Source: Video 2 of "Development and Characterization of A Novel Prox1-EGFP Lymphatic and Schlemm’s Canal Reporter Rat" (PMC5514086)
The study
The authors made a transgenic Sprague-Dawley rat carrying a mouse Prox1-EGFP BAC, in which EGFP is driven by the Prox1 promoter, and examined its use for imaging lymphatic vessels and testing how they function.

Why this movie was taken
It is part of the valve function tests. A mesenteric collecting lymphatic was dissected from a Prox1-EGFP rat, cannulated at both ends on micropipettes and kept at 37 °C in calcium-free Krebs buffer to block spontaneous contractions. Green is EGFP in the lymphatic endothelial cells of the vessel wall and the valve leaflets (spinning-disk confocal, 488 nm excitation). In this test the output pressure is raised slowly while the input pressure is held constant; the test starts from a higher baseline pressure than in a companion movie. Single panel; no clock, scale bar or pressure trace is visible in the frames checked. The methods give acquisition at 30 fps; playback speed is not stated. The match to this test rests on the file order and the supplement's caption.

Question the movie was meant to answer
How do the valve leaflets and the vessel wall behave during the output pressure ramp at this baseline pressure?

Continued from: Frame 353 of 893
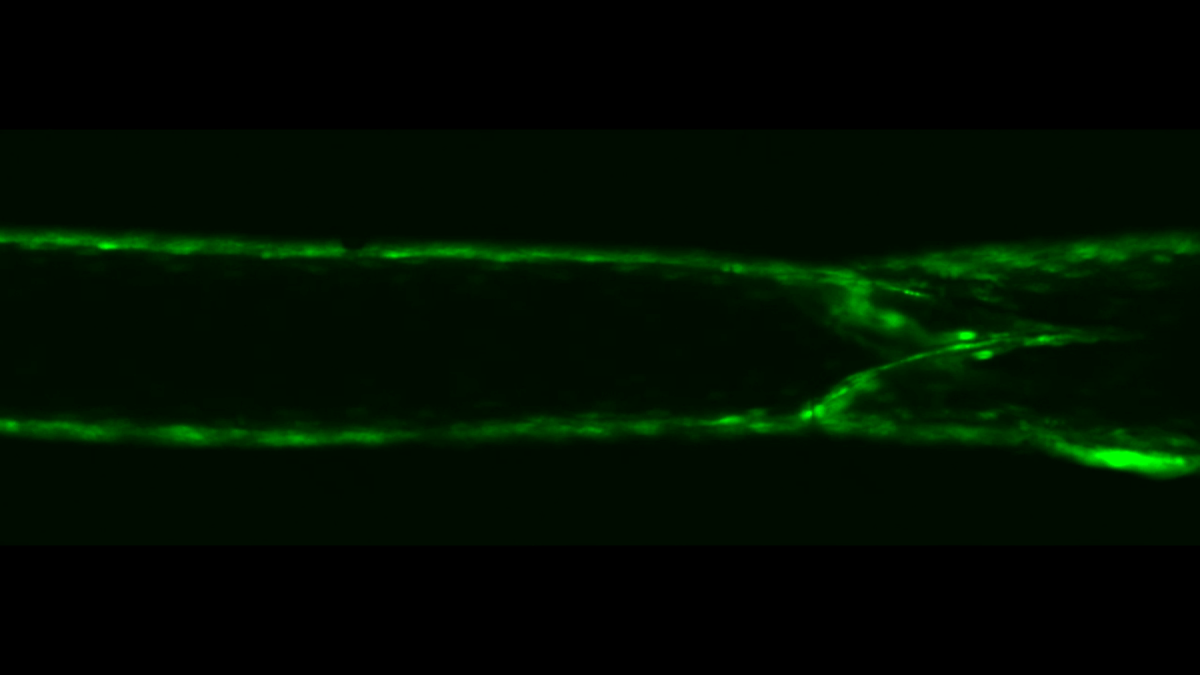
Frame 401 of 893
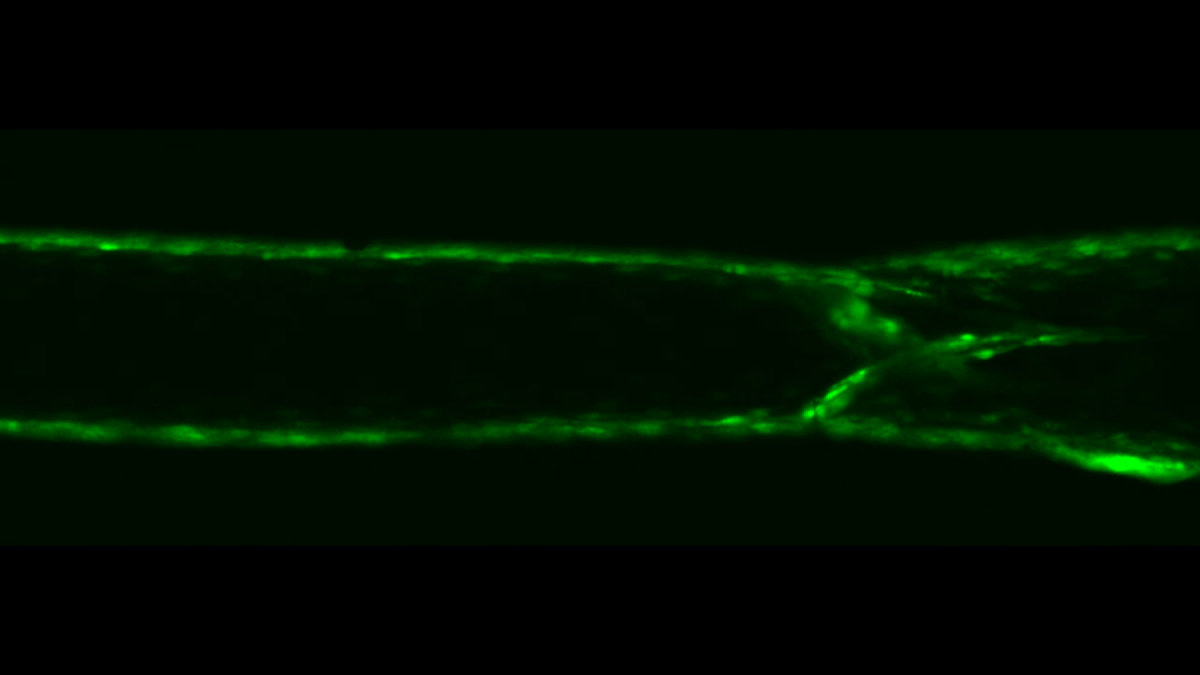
The closed valve holds while outlet pressure probably keeps rising, and the load goes on stretching the sinus. Both sinus walls, including the bright patch, move steadily outward, taking the sinus from about three to seven percent above its resting width, a little more than at the peak of the first ramp. The upstream wall keeps its diameter to within about a quarter of a percent. The opposite movement of the two sinus walls argues against drift. In similar tests, outlet pressure leaking back through a faulty valve widens the upstream vessel (PMC8931217), so its steadiness here is good evidence that the shut leaflets separate two pressures, though a very small leak could still go unseen.

The leaflets yield slowly rather than snapping. Their bellies bulge further toward the inlet early on, becoming rounder and more upright near the bases, and the paired bright endothelial cells settle marginally closer. The tips and bases hold, so anchorage appears to limit prolapse. The smooth line between the paired cells becomes less distinct, probably as the membrane shifts through the section.

The wall thus goes on stretching after the leaflets have nearly stopped moving, as expected once the leaflets support each other.

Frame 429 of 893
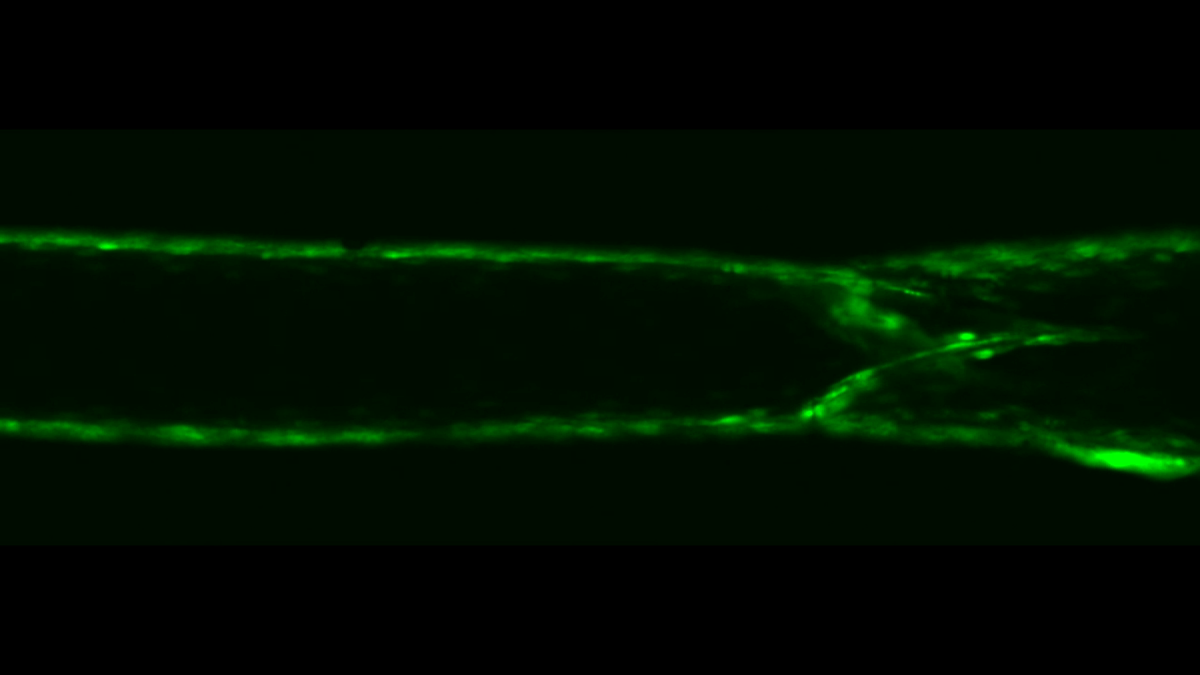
The valve stays shut while the load reaches its peak, then begins to unload. For about the first two thirds of the interval the sinus keeps widening, to nearly eight percent above its resting width at about frame 419, with the leaflets holding their rounded bellies. Both sinus walls then move quickly inward, losing almost half of that stretch in ten frames; the bellies ease slightly back toward the outlet, and the leaflet beside the bright patch regains its smooth, continuous line between the paired bright endothelial cells. Those cells barely change spacing, and the upstream wall holds its diameter.

Outlet pressure has probably stopped rising and dropped. The sinus wall recoils as soon as its load drops, whereas the leaflets should stay together until the pressure difference across them nearly vanishes. The same combination preceded the first reopening, which strengthens the reading of it as early unloading. The line also appeared during closure and faded under sustained load, so it probably marks an intermediate load at which the leaflet lies in the section, rather than peak tension. Reopening has not yet occurred.

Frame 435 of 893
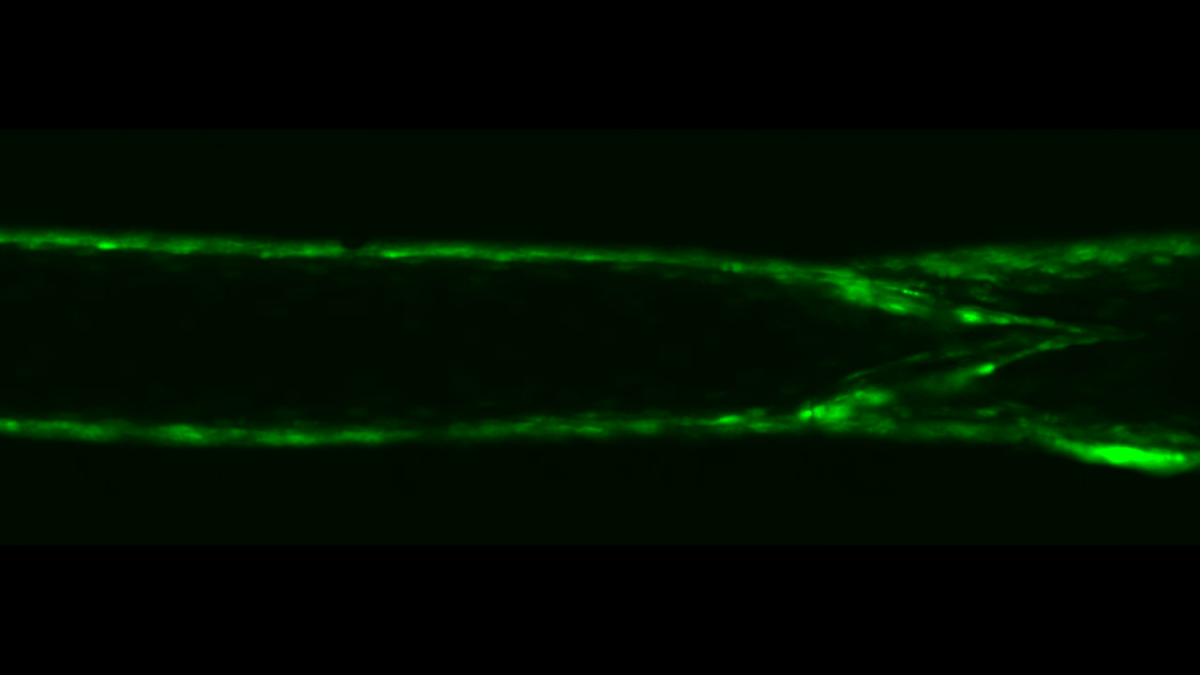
The valve reopens for the second time, confirming that the inward movement of the sinus wall was early unloading. The paired bright endothelial cells part only slightly at first, then spring apart over the last four frames until they are about three times as far apart as at the start. Both leaflets contribute, and the belly opposite the bright sinus patch flattens toward its wall. The tips stay close, restoring the tapered funnel.

Outlet pressure has probably fallen far enough for stored leaflet tension and inlet pressure to overcome the remaining closing load. Both sinus walls keep moving inward throughout, from about four percent to one percent above resting width, while the upstream tube changes by only a fraction of a percent, again pointing to outlet-side pressure loss rather than contraction.

The taut line beside the patch fades and stays almost in place as its neighbouring bright cell moves away. It may therefore be another fold or edge of the leaflet, which weakens my earlier reading of the cells' residual spacing as mostly leaflet thickness.

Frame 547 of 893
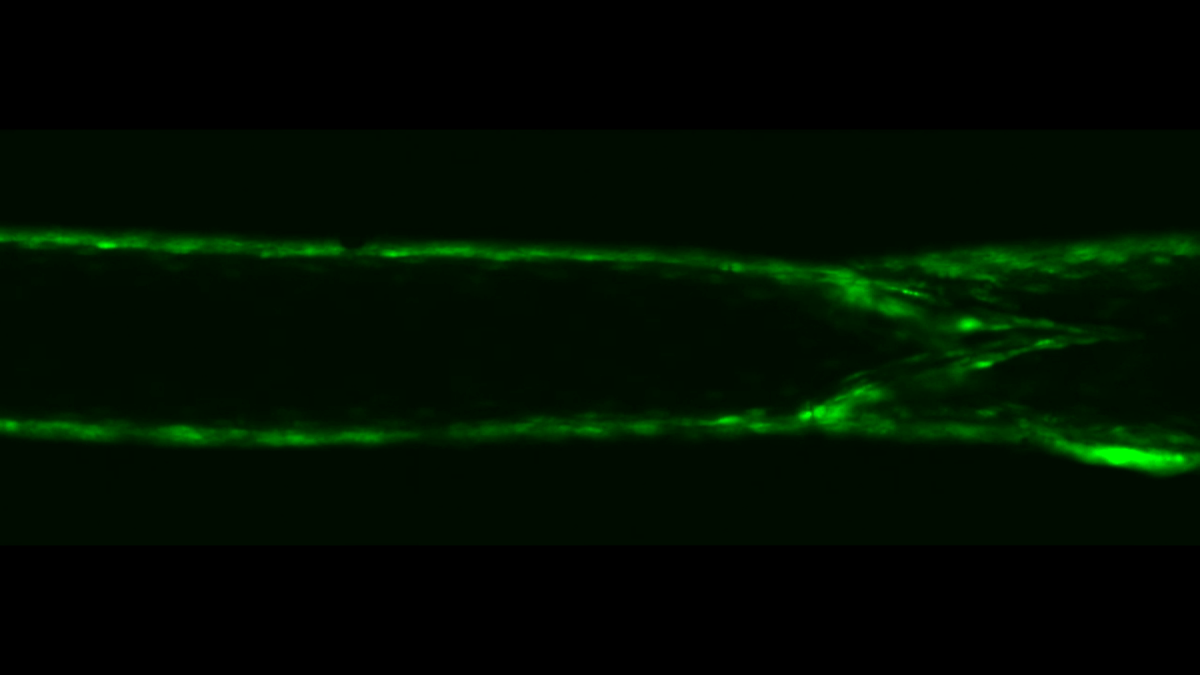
The valve finishes its second reopening, rebounds, rests in its open funnel and then starts a third closure. The bright endothelial cells midway along the leaflets first part beyond their resting spacing, by about a tenth. They then draw together to about a tenth less than resting, 20 frames into the interval, and recover within another 20. The sinus narrows at the overshoot and re-widens slightly at the dip, with the same timing as after the first release. A matching undershoot and rebound of outlet pressure is therefore likelier than the leaflets ringing alone.

From about the middle of the interval the cells converge again, slowly and then faster, and lose about a quarter of their spacing. The leaflet opposite the bright sinus patch moves somewhat more, and its belly begins to sag into the lumen, while tips and bases hold. Both sinus walls ease outward at the same time, by about one percent, so wall and leaflets respond to the load together, the leaflets by far the more.

Outlet pressure is probably rising again. The return to almost the same open spacing after two loadings suggests largely elastic leaflets with little lasting stretch. Nothing suggests contraction, and the valve has not yet reached its closed shape.

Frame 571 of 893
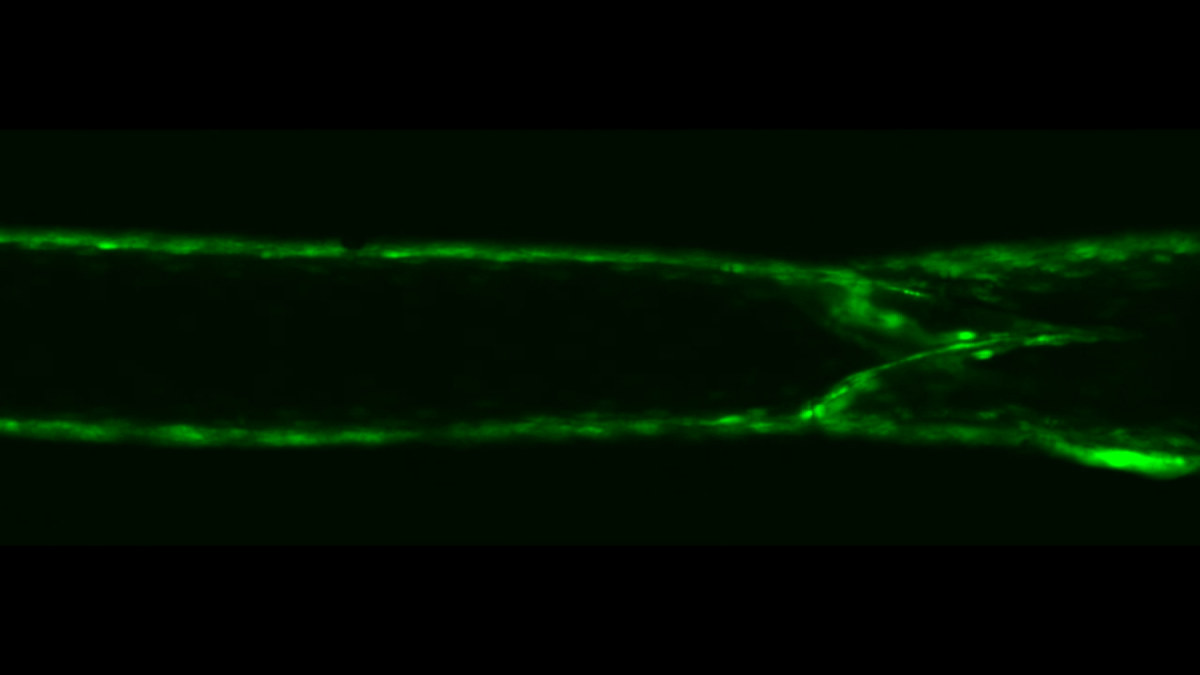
The valve completes the fast part of its third closure. The bright endothelial cells midway along the leaflets approach from both sides almost equally, starting gently, moving fastest through the first half of the interval, and nearly stopping at about half their starting separation. As they slow, the belly opposite the bright sinus patch keeps sagging toward the lumen and the other bulges toward the inlet near its base, so the load is still reshaping the leaflets after their middle portions meet.

The leaflet beside the patch again gathers its strands into one smooth line before the cells stop, supporting that line as a sign of intermediate loading. The line shifts less than its neighbouring bright cell, which fits a fold or edge better than a simple leaflet thickness.

Both sinus walls move outward as the leaflets close, to about three percent above resting width, and the upstream tube loses its slight widening as they meet, just as before. Three closures in the same order suggest passive geometry and elasticity set the response, probably with outlet pressure rising again. The leaflet bases hold, without contraction. Sealing remains unproven.

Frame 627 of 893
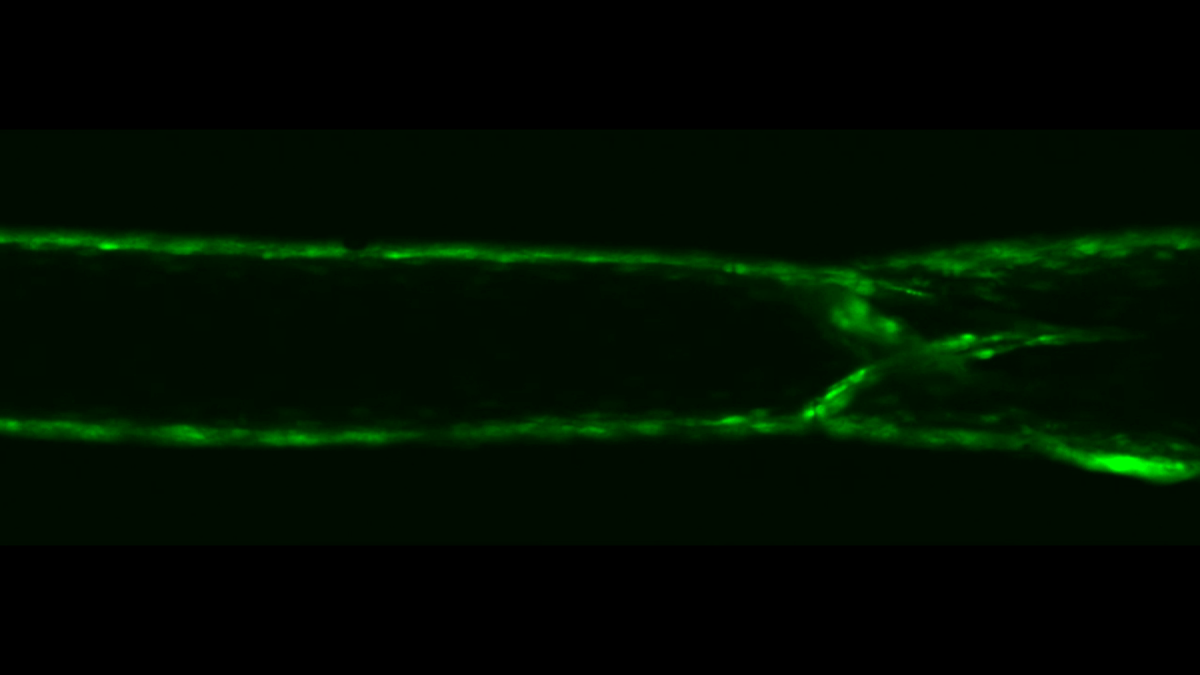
The closed valve is holding while the sinus goes on taking up load, as it did in the earlier closures. The bright sinus patch and the opposite sinus wall move outward together, steadily at first and a little more slowly toward the end, until the sinus is about seven percent wider than at rest, while the upstream wall keeps its diameter. Repeated distension on the outlet side alone strengthens the case that the shut leaflets hold two pressures apart, though a slow leak could still go unseen.

The leaflets yield only gradually. Their bellies become rounder and more upright toward the inlet, the paired bright endothelial cells settle marginally closer, and the tips and bases hold. The smooth line beside the patch again fades, supporting it as a mark of intermediate load, probably because the more strongly bulged membrane leaves the section.

Outlet pressure is probably still rising. The late slowing of the wall could mean a flattening ramp or stiffening as collagen is recruited; without a pressure trace, these cannot be separated. Nothing suggests contraction or reopening.

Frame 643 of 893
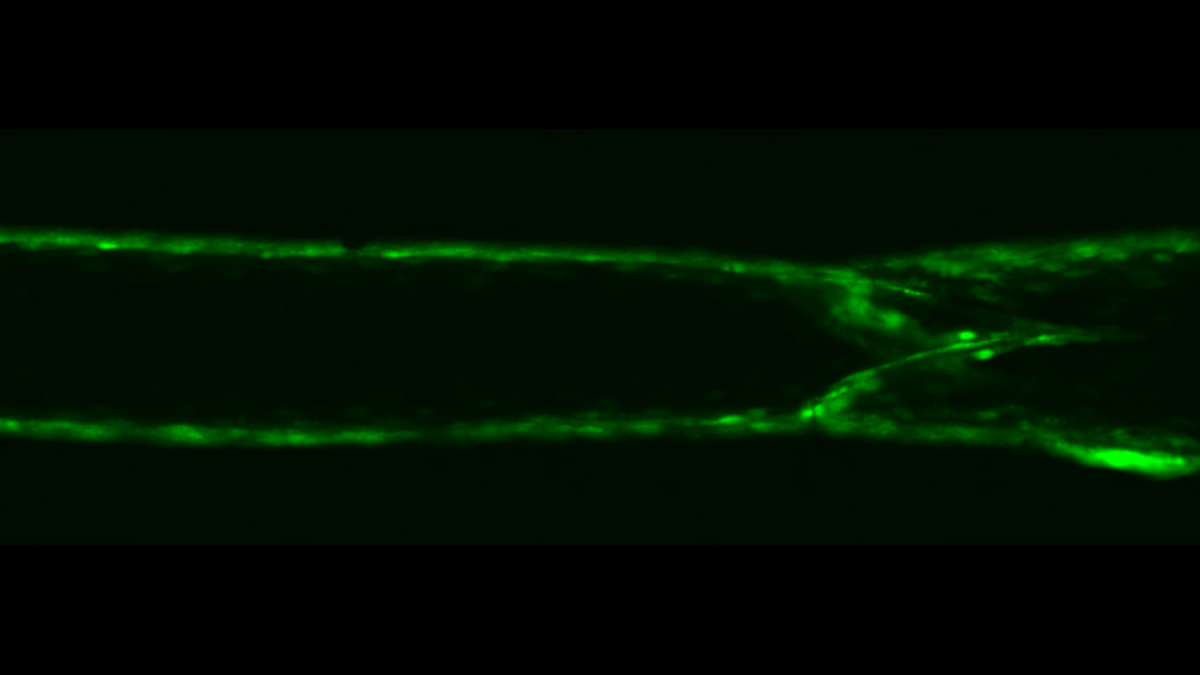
The valve is still shut but has begun to unload, for the third time in the same order. The sinus goes on widening slightly for roughly the first third of the interval, peaking near eight percent above resting width. The bright sinus patch then moves inward at a growing pace, with a smaller inward shift of the opposite sinus wall, and about half of the stretch is gone by the end, while the upstream wall keeps its diameter. Outlet pressure is therefore probably falling, and the elastic sinus recoils as its load drops.

The leaflets follow late in the interval. The leaflet beside the patch eases from its steep, rounded bulge into a longer curve, and its smooth line returns between the paired bright endothelial cells. Those cells part only marginally, so the remaining pressure difference probably still presses the leaflets together. The line's return as load falls again supports it as a sign of intermediate loading, with the leaflet moving back into the section. Below it, a looser strand separates near the base, consistent with slackening. Tips and bases hold; reopening has not yet occurred.

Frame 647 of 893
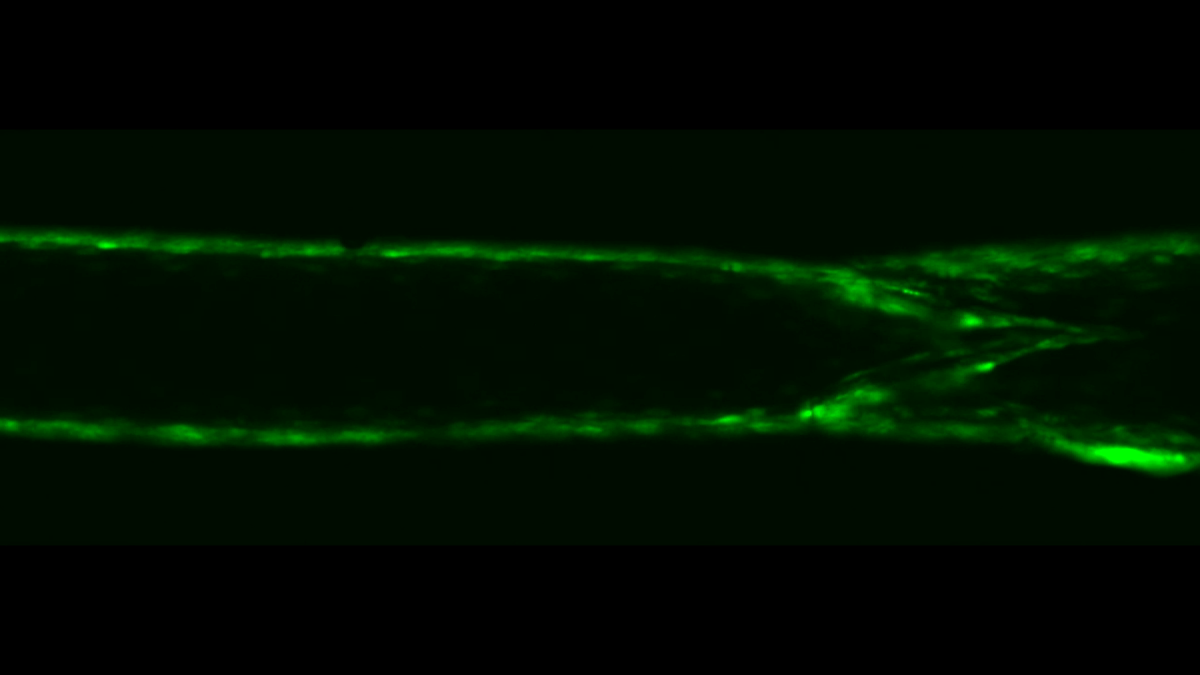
The valve reopens for the third time, confirming that the sinus wall's inward movement was early unloading. The paired bright endothelial cells part by about a third of their spacing in the first half of the interval, then move on to well over twice their starting separation. Both leaflets contribute almost equally. The belly opposite the bright sinus patch loses its rounded bulge and straightens back toward its wall, while the tips and bases hold and the tapered funnel returns.

Outlet pressure has probably fallen far enough for leaflet recoil and inlet pressure to win. Both sinus walls keep moving inward, giving up more than half of their remaining stretch, and the upstream tube scarcely changes, again without contraction. The three similar reopenings fit elastic leaflets that release without sticking, though flow between the tips remains unproven.

The taut line breaks into faint strands that stay put as the neighbouring bright cell moves away, so it is probably a fold or edge, perhaps near where the leaflets join the wall, rather than the leaflet's moving face.

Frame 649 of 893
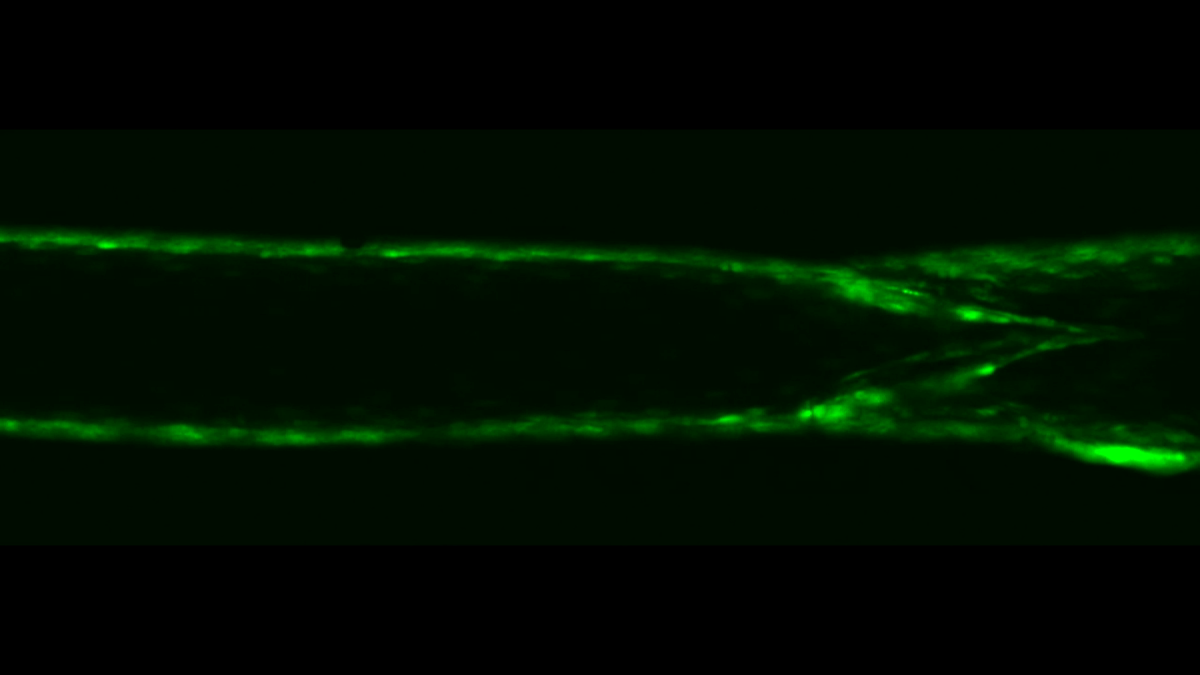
The valve is still reopening for the third time, and the leaflets are beginning to slow. The paired bright endothelial cells move apart by roughly another third of their spacing and end slightly wider than their resting separation. As in the first reopening, the leaflet opposite the bright sinus patch travels nearly twice as far as its partner and straightens toward its tip. That repeat makes a real mechanical asymmetry between the leaflets more likely than chance, although the same section angle would repeat too.

The slowing fits a thin elastic membrane nearing its unloaded shape: its stored tension runs down while fluid drag damps the motion. Inlet pressure probably adds a push, since the sinus walls are still moving inward and have almost reached their resting width, which suggests outlet pressure is still falling.

The faint strands beside the patch barely move as their bright cell retreats from them, again favouring a fold or attachment edge. Tips, bases and upstream wall hold, and nothing suggests contraction. Whether the tips now let fluid pass is still unresolved.

